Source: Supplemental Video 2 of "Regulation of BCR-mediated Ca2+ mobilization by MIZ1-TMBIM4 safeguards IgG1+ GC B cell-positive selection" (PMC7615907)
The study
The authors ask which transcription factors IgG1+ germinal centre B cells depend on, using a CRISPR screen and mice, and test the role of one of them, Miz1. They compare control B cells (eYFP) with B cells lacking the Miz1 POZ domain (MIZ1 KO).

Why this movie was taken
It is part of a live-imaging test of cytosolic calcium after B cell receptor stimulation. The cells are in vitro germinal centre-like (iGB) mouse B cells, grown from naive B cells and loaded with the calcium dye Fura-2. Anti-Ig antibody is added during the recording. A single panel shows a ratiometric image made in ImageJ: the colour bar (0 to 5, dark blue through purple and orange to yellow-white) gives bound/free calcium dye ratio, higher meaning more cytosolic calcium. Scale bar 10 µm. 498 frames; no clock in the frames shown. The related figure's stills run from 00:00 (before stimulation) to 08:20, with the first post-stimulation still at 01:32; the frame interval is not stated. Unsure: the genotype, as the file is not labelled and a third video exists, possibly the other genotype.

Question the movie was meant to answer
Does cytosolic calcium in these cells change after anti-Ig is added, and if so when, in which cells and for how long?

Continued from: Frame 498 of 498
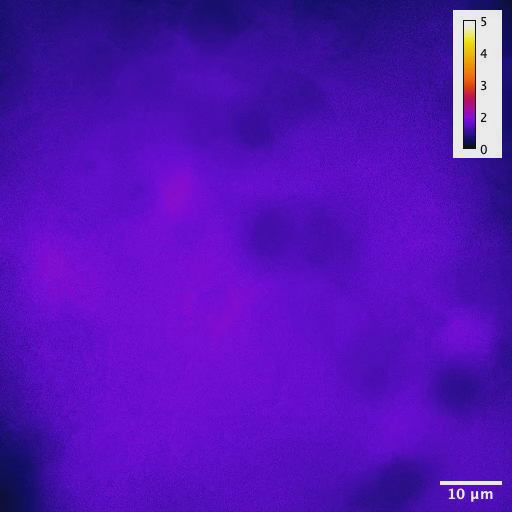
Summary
Crosslinking of B cell receptors activates Lyn, Syk and PLCγ2. The resulting IP3 releases calcium from the ER, and the emptied store opens Orai channels through STIM proteins, the main entry route in B cells (PMC10615893). SERCA and plasma-membrane pumps then restore the low resting level. That pathway is known from other work; Fura-2 shows only the resulting calcium.

Times assume about one second per frame, so that 498 frames match the 08:20 still. Ratios are approximate, because the printed scale is rounded. The B cells rest at about 1–1.5, with single cells firing unsynchronised transients up to about 2.1. An abrupt disturbance at frames 67–69 (about 1:07) is probably anti-Ig addition. Calcium starts rising near frame 81 (1:21) below and left of the central pair, then other groups and single cells join at different times, one as late as frames 115–123. The strongest areas reach about 2.7 between frames 99 and 115 (1:39–1:55). By frame 134 they are falling, by about frame 160 (2:40) the average is halfway back, and by frame 250 (4:10) most cells are near rest. The lower-middle group stays slightly above its starting level, perhaps through Orai entry. Two small groups rise weakly again, from about frames 290 and 376. The central pair stays low throughout.

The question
Partly. Cytosolic calcium does rise after the probable addition: the field averages about 1.2 through frame 80, rises from frame 81, averages about 2 near frame 110 and is largely back by frame 250, so the main response lasts about two to three minutes. It is uneven: the lower-middle and left groups respond most, several rounded cells switch on at frames 96–101 and another at frames 115–123, and the central pair never clearly does. Blur prevents a count of responders. The addition time and frame interval are inferred, and no unstimulated control is shown. A companion recording from the same study (Video 3) shows a similar disturbance at frames 67–69 and a rise from about frame 75, which supports antibody as the cause. Its average rise is about 1.5 times as large and its brightest cells reach about 3.8, so the response here is the weaker of the two. The movie cannot test Miz1, because neither recording is labelled by genotype and each is one field.

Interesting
1. Neighbouring cells start at different times: one group at frame 81, single cells near frame 99 and another at frames 115–123. A field-edge area rises near frame 160, but it was already raised before anti-Ig. The 10 µm cell that jumps at frame 99 had fired two transients of its own, at about frames 25 and 66. Cells may differ in IP3 threshold or receptor level, or antibody may arrive unevenly. Moderately sure of the timing, unsure of the cause. Test with labelled anti-Ig and confocal single-cell traces.

2. The central pair gains only about 0.2 at the peak, less than its surroundings, so blurred light alone could explain it. The upper cell of the lower-right pair also reads low but rises from about 0.8 to 1.6 by frame 123 and falls back, probably a weak late response. Low cells may have weak receptor signalling, spent stores or poor dye reporting. Sure they read low, unsure why. Test by adding ionomycin at the end, then staining for surface Ig and viability.

3. A low-calcium cell travels some 17 µm between about frames 345 and 439 without a calcium rise of its own, while responders show no clear travel. Low calcium may permit crawling, as T cells pause when calcium rises (PMC5747518), but this is one cell, so it is tentative. Test by tracking many cells with a membrane marker, with calcium clamped high or low.

